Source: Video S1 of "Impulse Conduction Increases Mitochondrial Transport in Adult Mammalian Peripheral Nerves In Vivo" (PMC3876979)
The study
The authors expose the saphenous nerve of living, anaesthetised adult mice, label its mitochondria, and use confocal time-lapse imaging to ask how mitochondrial traffic in sensory axons relates to impulse conduction. They compare untouched, sham-stimulated and electrically stimulated (1 Hz or 50 Hz) nerves.

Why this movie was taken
It is the 50 Hz example. The de-sheathed nerve was stimulated proximally at the groin, and conducted compound action potentials were recorded distally at the ankle. Mitochondria are labelled with TMRM, a dye that accumulates in polarised mitochondria (described as red; the frames supplied look grey). TMRM also labels Schwann cell mitochondria. Single panel; the foot is to the right, the cell bodies to the left. A node of Ranvier lies in the lowermost axon. The arrow was added by the authors to follow a mitochondrion. Frames are 1.97 s apart; the printed clock runs from 0 to 158 s. Time since stimulation began and the mouse strain (wild-type or YFP/CFP line) are not stated for this movie. No scale bar; the paper gives a 124 µm field of view, but this file may be cropped.

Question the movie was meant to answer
What do the mitochondria do, along the axons and around the node, while the nerve is stimulated at 50 Hz?

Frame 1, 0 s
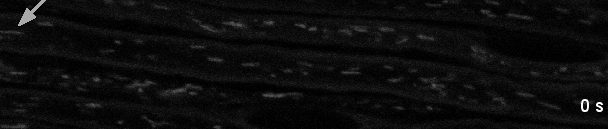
Sensory axons run in parallel through this living nerve, carrying both impulses and organelles between distant cell bodies and the foot. At each node of Ranvier, impulses admit Na+, which the Na+/K+-ATPase must pump out using ATP, much of it supplied by mitochondria. Axonal microtubules point their plus ends distally, so kinesin generally carries mitochondria toward the foot and dynein returns them toward the soma; in other mature axons most mitochondria are parked at any moment (only about 7-16% moved in untreated explanted spinal roots, PMC9157283). Firing at 50 Hz raises the pumping load, and the experiment asks whether traffic and docking change with it, especially around the node in the lowermost axon.

The mitochondria are polarised enough to retain TMRM, showing as discrete rods mostly aligned with the axons, as expected of organelles lying along microtubules. They are spaced apart within each fibre; the dark bands separating the fibres are probably the spaces between them, and the faint rims just inside probably myelin and Schwann cell cytoplasm. Some brighter, irregular clusters near fibre borders could be Schwann cell mitochondria, which TMRM also labels. The authors' arrow picks out one mitochondrion at the proximal end, so it may be about to travel distally. Stimulation is reportedly under way, but one frame cannot separate moving from stationary mitochondria or reveal any response to firing.

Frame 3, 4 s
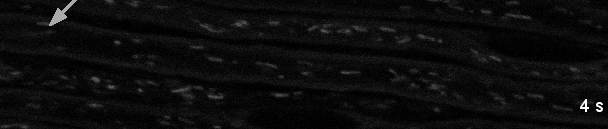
At least one mitochondrion is being carried along its axon toward the foot, the direction in which kinesin motors walk on the axon's plus-end-distal microtubules. The arrowed rod advances by a similar step in each interval, about 6 µm in 4 s if the field is the full 124 µm, so roughly 1.5 µm/s. That is too directed for diffusion and fits brisk motor transport. It is not whole-nerve drift, because a neighbouring rod in the same fibre stays put while the cargo approaches it. The moving rod fades at the end, probably by slipping out of the focal plane rather than losing its membrane potential.

Several rods in the middle axon hold position and are probably docked, although one between them appears to shift distally by a smaller distance. Mobile and parked mitochondria therefore coexist in these fibres. Around the lowermost axon, clusters change too ambiguously to identify arrivals, and without an unstimulated comparison this transport cannot be attributed to 50 Hz firing.

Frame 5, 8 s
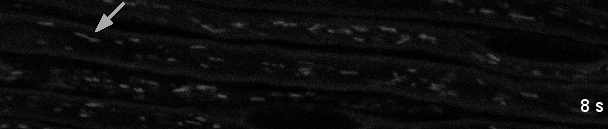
The arrowed mitochondrion is still being carried toward the foot, probably by kinesin. It slides past the parked rod in its own axon, so the docked organelle does not block it, and the two probably lie on different microtubule tracks. Its TMRM signal returns to full brightness, supporting the idea that it slipped out of focus rather than depolarised. It covers about 4.5 µm per interval, or 2.3 µm/s if the field is the full 124 µm, faster than the earlier 1.5 µm/s estimate. By the end it tilts across the axon, perhaps following an oblique microtubule or switching track.

Distal traffic is not confined to this fibre. In an axon nearer the bottom, another rod leaves a cluster and makes two similar distal steps, the second somewhat shorter, while several rods in the middle axon stay parked. No retrograde run is convincing yet, but four seconds is too short to judge directional balance or any effect of firing.

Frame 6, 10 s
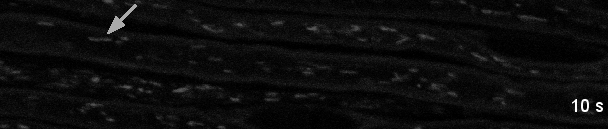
The arrowed mitochondrion keeps travelling toward the foot but has slowed, covering about 2.5 µm in this interval (roughly 1.3 µm/s if the field is the full 124 µm), about half its previous speed. It also swings back into line with the axon. The tilt therefore looks transient, probably from crossing between microtubules or following a bend in one. The slowing could reflect crowding, a change in the engaged motors or a track change, and these cannot be separated here.

Just ahead, traffic may be running both ways: of two small mitochondria, one holds position while the other appears to step about 2 µm toward the soma, approaching the arrowed rod. This is the first good retrograde candidate, probably dynein-driven, though one organelle leaving focus as another enters could mimic a single step.

In the axon nearer the bottom, the rod that left the cluster probably advances distally again while the cluster stays put, arguing against tissue drift.

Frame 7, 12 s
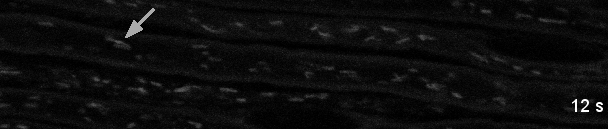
The arrowed mitochondrion is still moving toward the foot and has picked up speed. It covers about 3.6 µm, or 1.8 µm/s if the field is the full 124 µm, so the previous slowing was not the start of docking. A faint mitochondrion in the same axon stays in place, so this is cargo transport rather than tissue movement.

The rod has now reached the two small mitochondria that lay just ahead. It tilts again across the axon, with a dimmer strand close alongside, which is probably one or both of them overlapping it on a nearby track. That contact could be simple passing, brief tethering or the beginning of fusion, and this frame cannot distinguish them. No small mitochondrion is visible continuing behind it toward the soma, so the retrograde run suggested earlier remains unconfirmed.

In the axon nearer the bottom, a rod beside a stationary bright cluster probably makes another long distal step.

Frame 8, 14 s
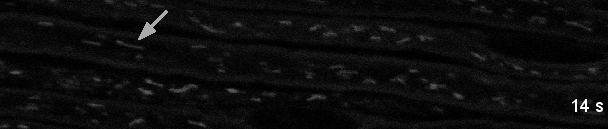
The arrowed mitochondrion has come through its encounter and is still moving toward the foot. It advances about 2.3 µm, or 1.2 µm/s if the field is the full 124 µm, slower than the step before, while a small spot just beneath it in the same axon stays parked. The dimmer strand that lay alongside is gone, and the rod is about as long as before, roughly 5 µm. This favours two organelles passing on adjacent tracks over lasting fusion or tethering.

A separate rod now lies behind it, on the soma side, where none was visible before. That strengthens the earlier retrograde candidate: the partner may have been pulled past by dynein. The jump would need about 3.5 µm/s, however, so a different mitochondrion entering focus or following distally remains possible.

In the axon nearer the bottom, the bright elongated mitochondrion holds its place while dimmer neighbours shift ambiguously. Nothing here isolates an effect of firing.

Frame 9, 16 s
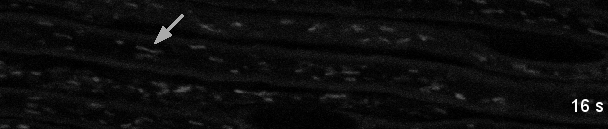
The arrowed mitochondrion is still being carried toward the foot and has sped up again. It covers about 3.5 µm, or 1.8 µm/s if the field is the full 124 µm. The repeated fast and slow steps are typical of motor-driven cargo, though a two-second sampling interval cannot show whether it pauses briefly between frames. A rod farther ahead in the same axon stays put, so this is still not tissue drift.

Beneath it, the small parked spot keeps its place and a second faint mitochondrion now lies just distal to it, alongside the cargo. That newcomer has probably come into focus, although it could have arrived along a neighbouring track.

The rod that lay behind the cargo has left its position, and one of similar length now sits about 6 µm nearer the soma. This strengthens the idea that it met the cargo and was pulled past by dynein, although about 3 µm/s is fast and a swap through focus remains possible. The compact spot now just behind the cargo lies where one of the two small mitochondria had been before the encounter, so it is probably a parked organelle uncovered as the cargo moved on, not a follower or a fission fragment.

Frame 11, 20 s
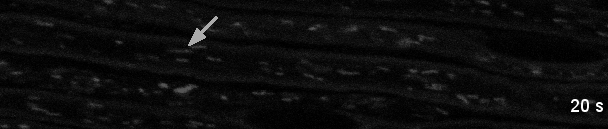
The arrowed mitochondrion is still being carried toward the foot, and a second mitochondrion in the same axon is probably travelling with it. The arrowed rod covers about 1.9 µm and then 4.4 µm, so it speeds up from roughly 1 to 2.2 µm/s if the field is the full 124 µm. The companion beneath it advances by about 3 µm and then 4 µm, keeping nearly abreast. The two stay separate, so kinesin is probably hauling them on neighbouring microtubules. A faint spot remains where the small parked mitochondrion was, so the companion is a different organelle that has left it behind, although swaps through focus remain possible.

The arrowed rod now draws up beside a mitochondrion that has held its position, probably docked, on a slightly different path. Well behind, the rod that seemed to run somaward after the encounter has stopped and holds its place, and the compact parked spot also stays fixed. A quick retrograde run followed by a rest fits dynein stepping and then pausing.

The arrowed rod's dimming is more likely a focus shift than depolarisation, since it keeps moving. In the axon below, the bright elongated mitochondrion remains in place.

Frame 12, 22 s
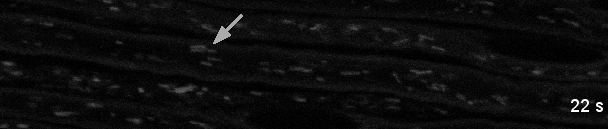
Two mitochondria in this axon are still being carried toward the foot almost in step, and both are overtaking parked ones. The lower companion gives the clearest evidence: it advances about 4.8 µm, roughly 2.4 µm/s if the field is the full 124 µm, and draws alongside a rod that stays put. This strengthens the case for two separate cargoes, probably hauled by kinesin on different microtubules, rather than organelles swapping through focus.

The arrowed mitochondrion has probably slid past its docked neighbour in the same interval. Only a short piece now lies beyond the docked one, its leading end about 5 µm farther on, so the rod may be partly out of focus. The docked mitochondrion now looks thicker, perhaps because another organelle overlaps it. The arrowed rod could instead have stalled there or divided, leaving a part behind; the next steps should help decide.

Parked rods do not block the axon, but no response specific to firing is evident.

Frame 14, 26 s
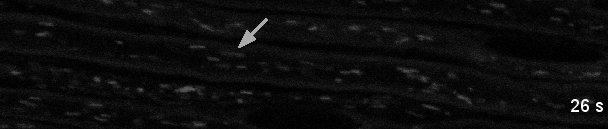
The arrowed mitochondrion has passed its docked neighbour and is still being carried toward the foot, probably by kinesin. It first creeps about 1.2 µm, then runs about 4.5 µm (roughly 0.6, then 2.3 µm/s if the field is the full 124 µm). The docked organelle keeps its place and looks slim again, so its earlier thickening was probably overlap. The runner re-emerges at full length, which argues against a stall or fission, though it remains dim, probably from lying slightly out of focus.

The companion below shows a similar rhythm: it advances only about 1 µm beside its own parked rod, then leaves it. Two rods now lie ahead, so its last step is uncertain, about 3 or 6 µm. Both cargoes may have slowed in local crowding around docked mitochondria, but chance pauses fit too.

Farther toward the foot in the same axon, a rod slides about 3 µm the other way, past a parked spot it briefly overlaps, which fits slow dynein-driven traffic at about 0.7 µm/s. One axon therefore carries cargo in both directions. In the axon beneath, a small mitochondrion probably makes two distal steps while the bright elongated one stays nearly fixed. None of this can yet be tied to firing.

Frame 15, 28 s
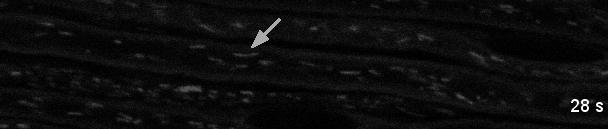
The arrowed mitochondrion is still being carried toward the foot, at a moderate pace. It covers about 2.5 µm, or 1.3 µm/s if the field is the full 124 µm, while the docked mitochondrion it overtook keeps its place. It is also bright again along its whole length, about 5 µm and gently bowed. This supports a focus change rather than depolarisation or fission, and the bow probably reflects a flexible organelle following a curved track.

Its companion is probably still abreast of it. Of the two rods that lay beneath, the nearer has left its place, a rod sits at the farther position, and a faint mitochondrion beyond that has brightened. The simplest reading is that both stepped about 4 to 5 µm distally, the leading one now overlapping the faint organelle, but a rod leaving focus while its neighbour stayed put would look similar.

Farther toward the foot, the somaward rod slips back a further 2 µm and is now clear of the parked spot, supporting a real retrograde run. Nearer the cell bodies, two rods appear to step distally by about 3.5 and 4.5 µm beside a nearly fixed neighbour, possibly further cargoes. Nothing yet links this traffic to firing.

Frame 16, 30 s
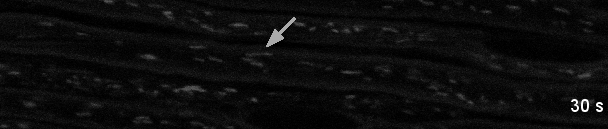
The arrowed mitochondrion is still being carried toward the foot at the same moderate pace. Both its ends advance about 2.5 to 3 µm, or roughly 1.3 µm/s if the field is the full 124 µm, while docked rods behind and ahead in the axon hold position. It loses its bow and lies nearly straight at about the same length, which supports a flexible organelle bending along its track. It is dimmer again, probably from focus.

Just beneath it, the mitochondrion that had brightened ahead of the companion is gone from its place, and two small mitochondria now form an overlapping oblique pair slightly nearer the soma. One may have been pulled back by up to 2 µm, probably by dynein, or the companion may have stepped about 3 µm distally to join it. One interval cannot tell these apart or show contact or fusion.

Farther toward the foot, the somaward rod moves another 3 µm, faster than before at about 1.5 µm/s, so this axon's retrograde run is now hard to dismiss as jitter. Many mitochondria in the uppermost axons appear or vanish together, which suggests a focus shift rather than a burst of traffic driven by firing.

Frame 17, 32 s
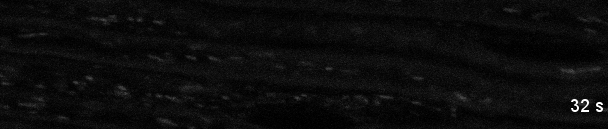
No transport step can be read from this interval, because the optical plane has probably moved to a different depth in the nerve. Docked and moving mitochondria fade together across several axons, including the bright elongated one that had held its place in the lower fibre. Other rods appear abruptly, for example in the uppermost axons toward the cell bodies. Motors would not relocate so many organelles at once in two seconds. A wave of depolarisation caused by firing is also unlikely, since it would dim TMRM without revealing new, sharply labelled mitochondria. The broad dark bands between fibres stay roughly in place, so this is probably still the same stretch of nerve.

The arrowed mitochondrion can no longer be identified, and the authors' arrow is gone. A faint smear remains near its last position, which could be the same rod out of focus or another organelle. Its disappearance therefore does not show that it stopped, docked or lost its membrane potential.

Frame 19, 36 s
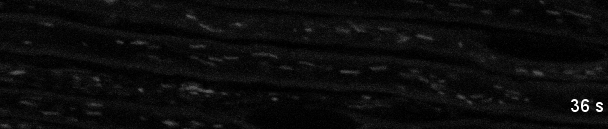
The nerve is back close to its earlier optical plane, and its mitochondria are still polarised and mostly parked. Docked rods in the middle axon and the bright elongated mitochondrion in the fibre below reappear together. This supports the earlier reading that the fading was a focus change, not a depolarisation wave caused by firing.

The arrowed mitochondrion has probably stopped. A rod of the same length, on the same track, lies within about 1 µm of where it was last seen and hardly shifts over the last two seconds, in a place that was empty before it arrived. Its signal is intact, so loss of membrane potential is unlikely to explain the stop; kinesin may have disengaged or an anchor may have caught it, and a lookalike entering focus cannot be excluded.

Behind it, a rod leaves its place and a thin, oblique strand appears about 3.5 to 4.5 µm farther toward the foot (roughly 2 µm/s if the field is the full 124 µm), just beneath a parked rod. That fits kinesin-driven transport on a crossing microtubule. Another rod ahead of the parked pair, and the somaward one farther toward the foot, each shift about 0.5 to 1 µm back, so retrograde movement here is slow. No firing-specific response is evident.

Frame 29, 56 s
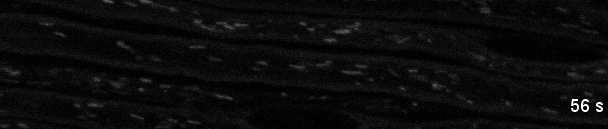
The middle axon carries mitochondria both ways past anchored ones, so this stretch exchanges cargo without losing its parked population altogether. Two rods near its proximal third hold position to within about 0.5 µm for the whole 20 s, probably docked. A smaller rod slips beneath them and runs on toward the foot, covering about 17 µm by 44 s at close to 2 µm/s if the field is the full 124 µm, which fits kinesin. The rod that is probably the arrowed mitochondrion rests until about 44 s, bends at its distal end, then leaves the plane or moves on by 50 s, so its stop looks like a pause.

The retrograde traffic is now clear. The rod farther toward the foot creeps somaward until about 44 s, overlaps a docked rod for a few seconds, then a rod emerges on the soma side and runs back about 11 µm between 48 and 56 s, roughly 1.4 µm/s. That fits dynein, although identities could have swapped during the overlap.

In the fibre below, the bright elongated mitochondrion separates into several, and the leading ones move distally, so it was probably a group of overlapping organelles. Another runs about 17 µm distally through the narrower part of that fibre. The node shows no readable gain, and nothing isolates an effect of firing.

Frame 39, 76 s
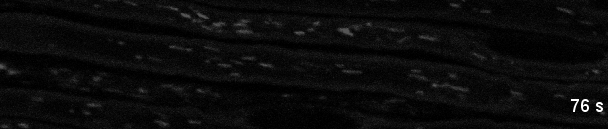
Mitochondria continue to be carried back toward the cell bodies. In the middle axon, the somaward rod that had emerged past the docked one keeps going, covering about 9 µm between 56 and 66 s (roughly 0.9 µm/s if the field is the full 124 µm), while a fainter mitochondrion it slides over stays put. After that it leaves its place and cannot be followed. From 70 to 76 s, a mitochondrion in the fibre above appears to shift about 5.5 µm the same way, speeding up to about 1.1 µm/s past a nearly fixed neighbour. Both fit dynein-driven transport, slower than the fastest distal runs, and the first is tracked at every time point, so it is the firmer case.

A rod farther along the middle axon keeps its place throughout, so it is probably docked. The upper fibre's mitochondria fade and return together, probably through focus, so counts here do not measure arrivals or departures. The node shows no readable accumulation, and nothing separates these movements from ordinary traffic without firing.

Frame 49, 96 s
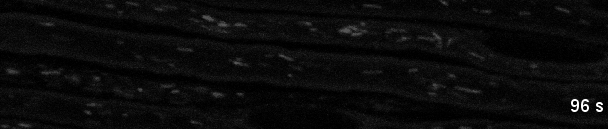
Mitochondria keep switching between parking and transport, with distal runs now the clearest movement. In the middle axon, one mitochondrion travels about 21 µm toward the foot between 80 and 92 s, near 1.8 µm/s if the field is the full 124 µm, sliding beneath a docked rod without stopping; that fits kinesin on a separate track. On another track, a rod advances about 3.5 µm from 90 to 92 s and a similar distance by 96 s, slowing from roughly 1.7 to 0.9 µm/s. A rod behind it slips about 1.5 µm somaward, too little to establish a dynein-driven run.

The rod I called docked holds until about 88 s, while the runner passes, then shifts about 4 µm distally by 96 s. It may have been only paused, although replacement by another organelle is possible. One at the distal end stays put from 84 s, arguing against tissue drift.

In the fibre above, one mitochondrion closes a 4 µm gap with a parked neighbour until they overlap as a single bright body; this could be contact, fusion or superposition. The node shows no readable gain, and no firing effect is separable.

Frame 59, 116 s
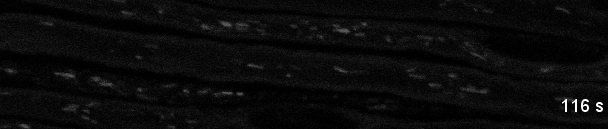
A mitochondrion in the middle axon runs toward the foot and then stops, a transition from transport to parking followed without a break. It moves about 11 µm in 20 s, at roughly 0.9 µm/s until 106 s, then slows to about 0.4 µm/s and hardly shifts after 112 s (assuming a 124 µm field). It keeps its TMRM signal, so depolarisation is unlikely to explain the stop. Kinesin may have disengaged, or an anchor such as syntaphilin may have held it. In cultured neurons, Ca²⁺ acting through Miro can halt mitochondria (PMC4211407), but a few seconds' rest cannot distinguish docking from a pause.

A rod behind it steps about 3.5 µm distally around 102 s and is near that place at the end, while one nearer the soma probably moves about 6 µm the other way, fastest between 106 and 110 s, fitting dynein. The elongated rod toward the foot only creeps about 1 µm, arguing against tissue drift. In the fibre below, at least two rods set off distally from about 110 s, the clearer one covering about 8 µm by 116 s, near 1.4 µm/s. The node shows no readable accumulation, and one arrest cannot be tied to firing.

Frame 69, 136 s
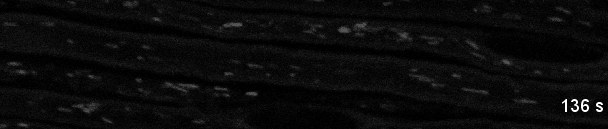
The mitochondrion I described as having stopped in the middle axon was only pausing. It stays parked until about 120 s, then resumes toward the foot, covering about 4 µm by 122 s and 6 µm more by 126 s (roughly 2, then 1.6 µm/s if the field is the full 124 µm). It slows as it reaches parked rods ahead, where overlap hides its fate. Firm anchoring is therefore unlikely for that earlier stop; kinesin probably disengaged briefly or met an obstacle. A rod behind it and the elongated one ahead hold position.

In the fibre below, several mitochondria advance distally as a loose convoy, mostly at 1-1.7 µm/s, then most bunch and slow after about 130 s. One rod runs on about 7 µm beyond the bunch by 136 s, so the track ahead is not blocked. A rod ahead of them shifts about 3 µm and rests from then on. Shared crowding or a local stop signal could explain the bunching, but it does not show docking.

Near the distal end, a mitochondrion probably moves 3-4 µm somaward, fitting dynein. No nodal accumulation or firing-specific effect can be established.

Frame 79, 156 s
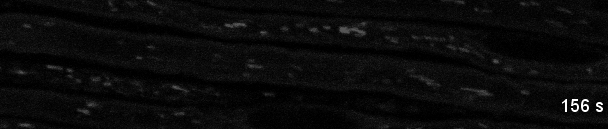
Transport continues to the end of the movie, and a long-parked mitochondrion joins it. In the distal part of the middle axon, a short rod leaves its resting place and moves steadily toward the foot, about 14 µm between 136 and 156 s (0.7 µm/s on average if the field is the full 124 µm), passing an elongated rod that stays put. Docking here is therefore reversible within minutes; probably kinesin re-engaged. In the opposite direction, the somaward rod near it slips back about 4 µm by 140 s and then shifts only about 1 µm until 154 s.

Nearer the soma, one rod advances about 1 µm by 140 s and then stays within about 0.5 µm, close to another that does not move. A faint spot toward the middle probably makes a 3 µm distal step around 150-152 s. In the fibre below, the bunched convoy thins and dims, leaving a remnant; its members may have moved on or left focus. In the fibre above, a rod perhaps moves somaward at 0.6-0.8 µm/s, fitting dynein.

In the lowermost axon, a mitochondrion probably advances toward a rounded fibre end that may mark the node and slows a few micrometres short of it. There is no readable nodal gain. Without an unstimulated comparison, this mixed traffic cannot be attributed to 50 Hz firing.

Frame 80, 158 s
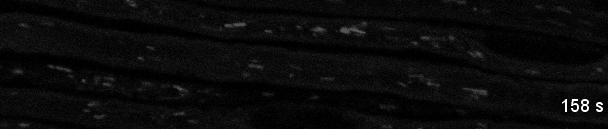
Docking and transport still coexist as the movie ends. In the middle axon, a pair of rods keeps its place and the elongated distal mitochondrion's proximal end barely shifts. Its distal tip appears about 1 µm shorter, while a faint body beneath it probably moves about 1 µm distally. Overlapping organelles sliding or changing focus explain this more simply than contraction or fission.

In the fibre above, a compact mitochondrion leaves its place and an oblique two-part body appears about 3 to 4 µm somaward. Dynein could have carried it there at roughly 2 µm/s (assuming a 124 µm field), but two rods nearer the soma also leave their positions and could have run 3-4 µm distally into the same spot. Direction is therefore unresolved, as is whether the parts touch or merely overlap.

The node shows no readable gain. Over 158 s, these axons kept polarised mitochondria and sustained traffic both ways: many distal runs, and at least one long somaward run along the middle axon. This movie alone cannot show that 50 Hz firing altered either.

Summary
Sensory axons move mitochondria along microtubules while parking others that can supply ATP locally, including for Na⁺/K⁺ pumping after impulses. From 0 to 30 s, one polarised mitochondrion ran toward the foot, probably hauled by kinesin, covering about 47 µm by 28 s (1.7 µm/s if the field is 124 µm; less if the file is cropped). It passed parked mitochondria and met one that was probably carried back toward the soma. A companion ran beside it from about 16 s. Near 32 s many mitochondria faded together and returned by 36 s, which fits a focus shift; the arrowed rod had then probably stopped until about 44 s. In the same axon another mitochondrion travelled somaward from about 18 to 66 s, with a slow stretch and an overlap with a docked rod, covering about 40 µm if it is one organelle, which fits dynein. Distal runs followed at 36-44 s and 80-92 s. One runner slowed at 106-112 s, rested until about 120 s, then resumed. A loose convoy advanced in the fibre below from about 110 s and mostly bunched after 130 s. From 136 s a long-parked mitochondrion set off toward the foot.

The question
During reported 50 Hz stimulation, the axons carry mitochondria in both directions at about 0.7-2 µm/s while others stay parked, and parked ones can restart. The arrowed mitochondrion at 0, 14 and 28 s shows distal transport; the rod at 26, 36, 52 and 66 s shows somaward transport. Around the node in the lowermost axon, signal falls only as much as the whole field, so there is no sign of accumulation, although the nodal gap is hard to place and Schwann cell labelling interferes. In the companion movies, far more of the brightest TMRM signal was still in place 20 s later without stimulation (about 95% untouched, 94% sham) than at 1 Hz (84%), in another 50 Hz nerve (82%) or here (47%). That fits more traffic with firing, but these are single examples; this movie is noisier, the others contain more fixed bright structures, and focus changes lower the score. It does not establish that firing caused the difference.

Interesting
First, moving mitochondria sometimes slow near parked ones, as at 22-26 s and around 126 s. Parked organelles may crowd the tracks, but chance pauses fit too, and others passed without slowing at 80-92 s. Confidence is low. Faster imaging with microtubules labelled could test whether slowing clusters at these encounters more than at random sites.

Second, mitochondria in the fibre below travelled as a loose convoy, then most bunched after about 130 s while one ran on. A shared track or local Ca²⁺ signal acting through Miro could coordinate them. Confidence is low, because identities and focus are uncertain. Sparse photoactivatable labelling with axonal Ca²⁺ imaging could test this.

Third, the middle axon's mitochondria shift in distribution. Its central third falls from about eight distinct mitochondria in the first 30 s to two or three in the last 30 s, while the distal third rises from about five to eight and the proximal third hardly changes. Uniform bleaching or depolarisation would not raise one stretch while lowering another, so net distal movement is possible, but uneven focus could do the same. Confidence is moderate in the change and low in its cause. Z-stacks with a potential-independent mitochondrial protein alongside TMRM, in stimulated and sham nerves, would separate these.

